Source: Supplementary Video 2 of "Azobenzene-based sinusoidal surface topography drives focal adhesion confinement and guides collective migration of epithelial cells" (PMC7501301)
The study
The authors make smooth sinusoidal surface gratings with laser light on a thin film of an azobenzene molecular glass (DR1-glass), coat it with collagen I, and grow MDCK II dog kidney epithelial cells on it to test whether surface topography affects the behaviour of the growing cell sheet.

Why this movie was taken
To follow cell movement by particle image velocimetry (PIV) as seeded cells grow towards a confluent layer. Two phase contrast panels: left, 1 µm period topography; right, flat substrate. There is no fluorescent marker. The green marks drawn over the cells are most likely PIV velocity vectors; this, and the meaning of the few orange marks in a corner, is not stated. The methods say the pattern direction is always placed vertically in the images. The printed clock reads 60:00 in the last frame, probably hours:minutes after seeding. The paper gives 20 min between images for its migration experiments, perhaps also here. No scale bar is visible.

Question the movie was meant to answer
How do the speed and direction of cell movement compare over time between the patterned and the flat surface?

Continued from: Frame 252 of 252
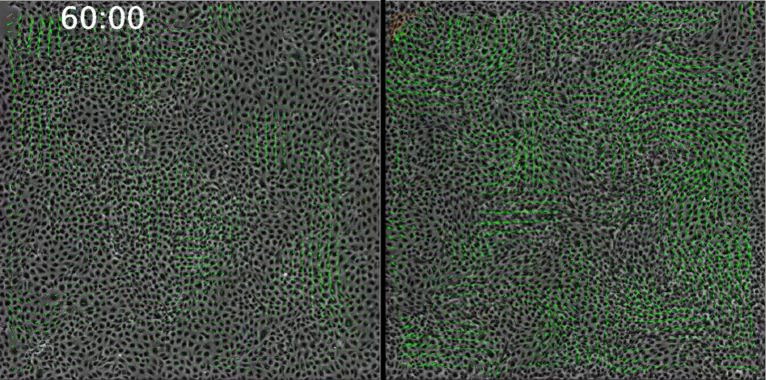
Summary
MDCK cells move by combining integrin-based crawling on collagen with pulling through cell–cell junctions; the ridges probably bias the crawling, while junctions spread that bias between cells but also dilute it. At the start, both populations were scattered, the ridges holding about two-thirds as many cells, most of the elongated ones lying along the pattern. Ridge cells already travelled mainly along it in the first 3 h 40 min. By about 13:20, both populations had gathered into cohesive islands. By 24:00, ridge islands had become strands travelling along the pattern, while flat islands fused into a branching sheet. At 29:00, long corridors separated the strands, whereas flat streams pointed several ways around irregular gaps. Both sheets were nearly continuous by 43:00. The flat sheet's last round hole closed mostly at 44:00–46:00, and the ridge sheet's central pocket at 52:20–54:00. From about 44:00 the ridge sheet carried opposite streams along the pattern; it moved least at about 50:00–53:20, then picked up again. The flat sheet kept bending and swirling to 60:00. Cell numbers roughly tripled on the ridges and almost doubled on flat, reaching similar density, probably through division, which I could not follow directly.

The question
The movie answers direction fairly clearly and speed only partly. On the ridges, movement favours the pattern axis, either way, from single cells (by frame 83) to confluence (frames 250–252). The bias is strongest in islands and strands, where over four-fifths of the faster cells travel within 30° of the ridges, and looser at confluence, where about two-thirds do; on flat, about a third do throughout, as expected without a preference. Flat streams are locally aligned but share no lasting axis. Movement speeds up on both sides as groups form, and cells travel about equally far on the two surfaces until about 43:00. Thereafter ridge cells lag, by about a fifth to a quarter late in the movie, while flat cells keep or slightly raise their pace. Sparser seeding on the ridges could explain their later closure, but less easily this lag at equal packing. One field per surface and unreliable tracking over bare substrate keep the speed difference provisional.

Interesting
First, the travel axis outlasts cell elongation: packed ridge cells look rounder, yet their main streams still follow the pattern, though less strictly. Basal adhesions may keep sensing ridges after shape stops reporting them, while neighbours pull cells off axis; in carcinoma cells, cell–cell contacts likewise restrain contact guidance (PMC5394287). I am moderately confident; image paxillin and basal actin while tracking cells, and disrupt E-cadherin to test coupling.

Second, the confluent ridge sheet arranges its flow as opposite streams, one of which comes to dominate, and shows no closed swirl like the flat one's. The ridges may resist crosswise motion and so stretch turning flows into lanes; corneal epithelial sheets on grooved silk also advance less readily across the grooves (PMC3504005). The sheets may instead differ in maturity. Confidence is low to moderate; repeat across fields, vary ridge depth, and measure traction and flow correlation length.

Third, scattered cells on both surfaces draw into compact islands before spreading into sheets. Junctional cohesion may temporarily outweigh adhesion to collagen. I am confident of the gathering but not its cause, since division within groups could contribute. Track nuclei to separate merging from division, then vary collagen density, block E-cadherin or inhibit myosin II.

